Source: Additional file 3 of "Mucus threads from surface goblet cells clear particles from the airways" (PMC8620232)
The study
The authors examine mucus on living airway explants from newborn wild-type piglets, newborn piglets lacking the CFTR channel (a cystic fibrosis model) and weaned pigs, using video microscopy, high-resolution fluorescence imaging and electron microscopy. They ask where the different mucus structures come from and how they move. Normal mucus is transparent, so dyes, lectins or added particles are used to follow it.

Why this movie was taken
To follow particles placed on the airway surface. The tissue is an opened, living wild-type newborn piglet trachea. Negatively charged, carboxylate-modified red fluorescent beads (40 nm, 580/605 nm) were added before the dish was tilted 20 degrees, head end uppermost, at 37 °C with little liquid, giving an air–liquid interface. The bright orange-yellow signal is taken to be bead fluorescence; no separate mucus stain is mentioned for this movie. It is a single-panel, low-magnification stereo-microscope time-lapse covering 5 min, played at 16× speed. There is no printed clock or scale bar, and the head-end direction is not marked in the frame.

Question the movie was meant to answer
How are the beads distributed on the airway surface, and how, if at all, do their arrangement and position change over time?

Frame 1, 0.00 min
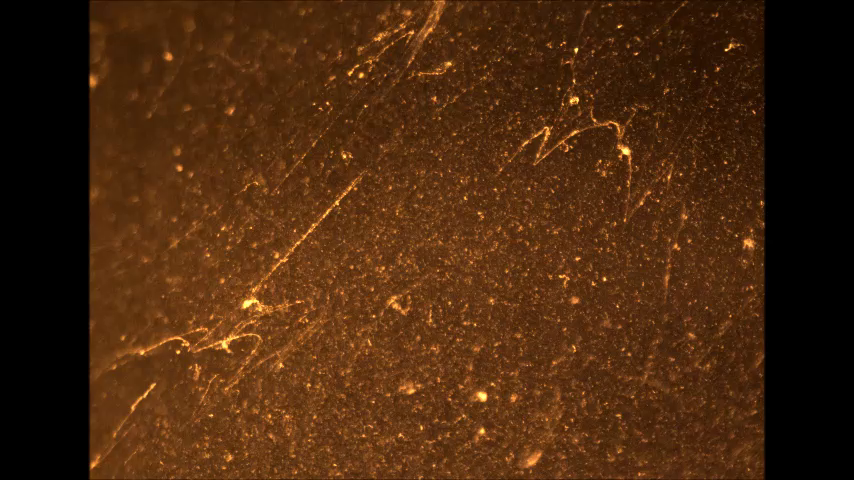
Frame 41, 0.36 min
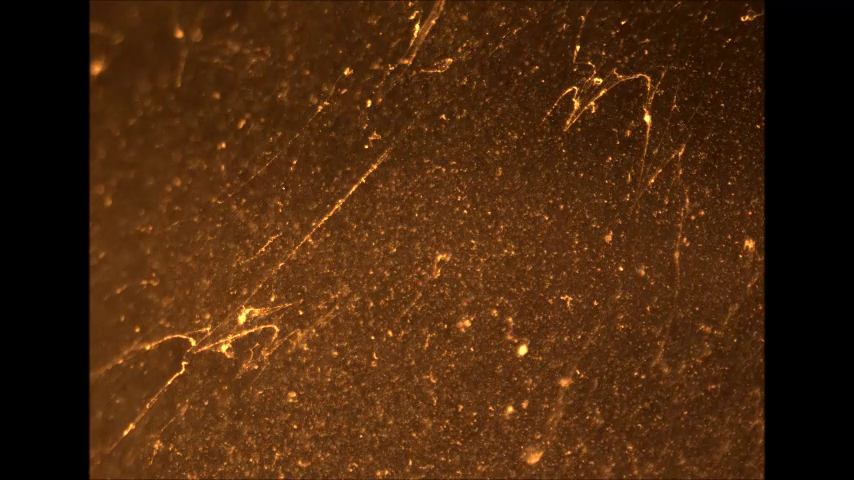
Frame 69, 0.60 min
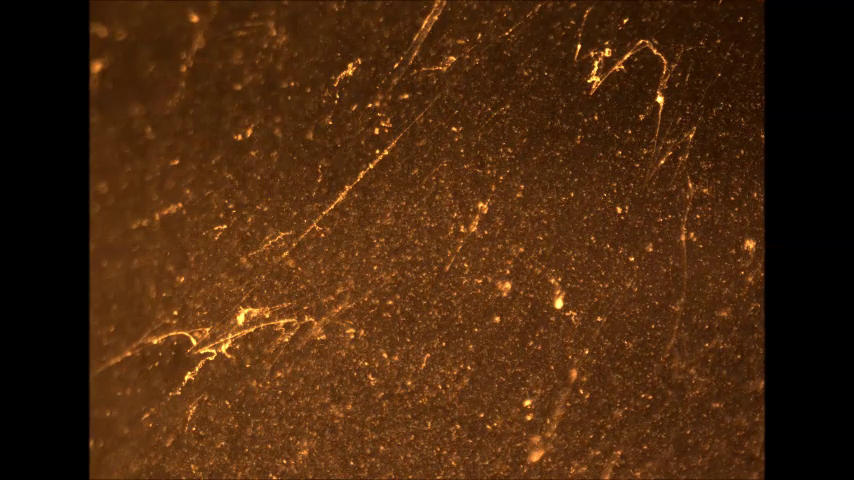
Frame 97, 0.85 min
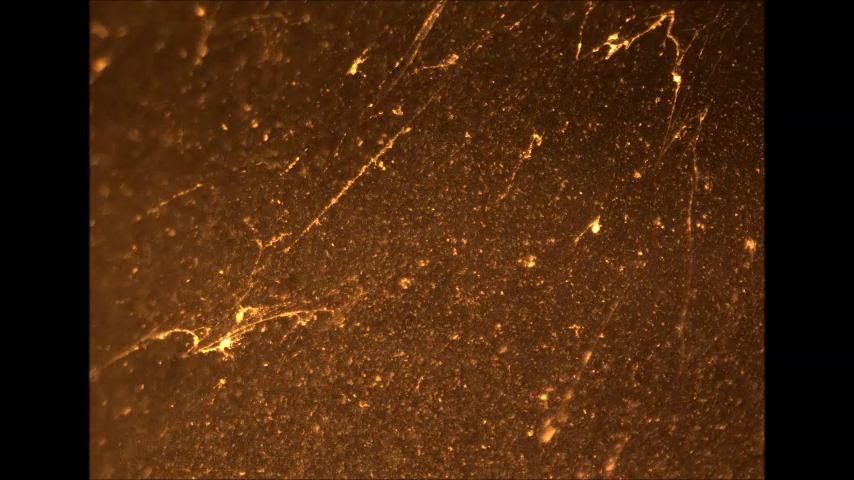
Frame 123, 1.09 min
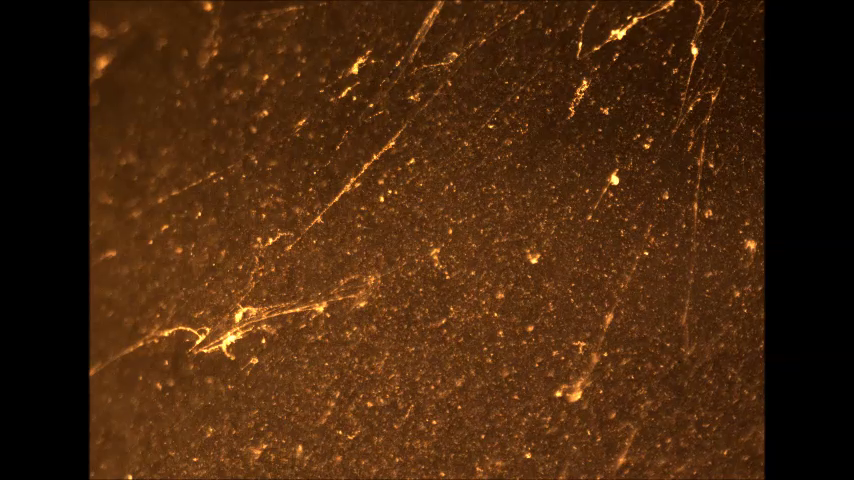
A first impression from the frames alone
Loose beads and one small clump travel against the mucus stream throughout the movie. Free clumps and strands all move obliquely one way, while the fine speckle between them drifts the other way in the same field and at the same time. A squiggly piece much larger than the speckle moves backward at the speckle's pace for about two minutes, while a brighter clump passes it going forward. Size alone therefore does not decide direction. Cilia sweeping mucus at one height and liquid returning or draining at another would explain it, so height or mucin attachment would sort each particle. The layers and the head end are not seen. If it is real in vivo, unbound particles could be carried away from the clearance direction until mucus catches them.

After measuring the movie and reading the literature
Loose beads drain downhill while mucus climbs
On one tilted pig windpipe, loose beads and one small clump slid downhill while beads gathered on mucus moved uphill, which the source paper already reports and puts down to gravity.

The limits come first. There is no level dish, reversed tilt or depth measurement, so gravity as the cause and height as the sorter are both untested by these movies.

What is seen is clear. In this one movie the fine speckle slides down the frame while beads gathered on mucus move up and to the right. Away from the black border, 104 of 154 windows drift down, 11 move up and 39 are near zero; shuffling the frames removes the signal. In the first minute 505 long tracks go down and 59 go up. The squiggly clump, the only one followed, moves about 1.6 mm down in 136 seconds at or slightly above the pace of its neighbours, while a brighter clump goes up. Size does not decide direction alone: even among the brightest first-minute tracks 119 of 199 go down. Yet brighter particles go up more often, so size, or mucus load, may still matter.

The meaning is ordinary. Figure 2A marks the top of the frame as UP, and the authors write that some beads drifted down with gravity while others were carried up against it. They also say that excess liquid drains. The drift is nearly vertical in the tracked area, unlike a reversed mucus path. By my estimate a film of only 2.4-3.9 micrometres would flow at the observed speed.

One result counts against simple drainage. Of 78 windows moving down in both the first and last minute, 74 are faster at the end and 2 slower, with the median rising from about 1 to 3 pixels per second. A draining film should slow. Upward tracks also sped up between minutes one and two, so I withdraw my earlier statement that they did not change. Exported frames are evenly spaced, but camera timing cannot be checked, and the last minute has only 14 upward tracks. Inflow, secretion, a meniscus effect or timing remain possible.

Elsewhere the repeat is partial. In the other bead movie 36 of 271 and 11 of 275 moving tracks fall, with two confirmed by eye. A few faint dots fall in the charcoal movie and in one dye movie; the second dye movie has 0 of 140. None has the dense falling speckle. The in vivo movie cannot be tested. I found no excess of falling beads being caught by mucus (28 against 25 switches in 2,293 tracks).

The observation is confirmed and already in the source paper. The proposed danger in living airways is not supported, since slope and buffer were imposed. What remains new is small: a tracked clump and an unexplained speed-up.

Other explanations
1. Return flow driven by cilia: about 10%. For: both streams share the field, and both speed up from minute 1 to 2. Against: drift is vertical rather than antiparallel to mucus. Decisive test, a level dish, not available.
2. Evaporation, meniscus or surface-tension flow alone: about 10%; as a contributor to the speed-up, more likely. Untested.
3. Stage drift or aliasing as the source of the opposed motion: under 1%. 39 of 154 windows are near zero and 11 move up while 104 move down.
4. Timing artefact for the speed-up only. The exported frame steps are even (111-113 file frames per 60 unique frames), but the camera's own intervals cannot be checked. A slowing capture rate would raise both streams together; upward values in minutes 2-4 do not exclude much of this, and minute 5 (0.57-2.90, below the roughly 3.5-3.9 expected) argues against it on only 14 tracks.
5. Size alone: rejected as sole rule, but brighter particles do go up more often, so a partial role stays open.
6. Height: untested. The clump passing the squiggle fits either different heights or a small sideways gap.

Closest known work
Nearest: PMC8620232 (source, opened): same movie, same two directions, gravity as cause. Left as new: only the tracked squiggle and the speed-up, neither explained.
PMC5596833 (opened, passages): same group and same 40 nm beads on piglet trachea; mucus bundles slower than and separate from liquid flow; no downhill stream in the passages returned.
PMC13345036 (preprint, opened, passages): newborn pig trachea, size-dependent transport; no downward drift in the passages returned.
PMC9060506 (search opening only): disks recoil backward on elastic strands in CF pigs; different cause.
PMC5845650 (search opening only): model of transport and mixing by airway cilia.

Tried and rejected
Stage drift, repeated and shuffled frames. Size alone. Capture of falling beads: 28 of 2,293 long tracks switch down-to-up and 25 up-to-down, so no excess over linking errors. Blur as a height test: moving pattern is blurrier at upper left (2.97 px against about 1.5 at centre), which cannot separate curved tissue from layering. Template tracking of the lower comet failed (about 0.5), so that passage was judged by eye. Cross-correlation was blind to sparse movers in movies 1, 4 and 7; particle tracking replaced it. Withdrawn from my first version: 107 of 165 windows (border included), and the claim that upward speed does not change.

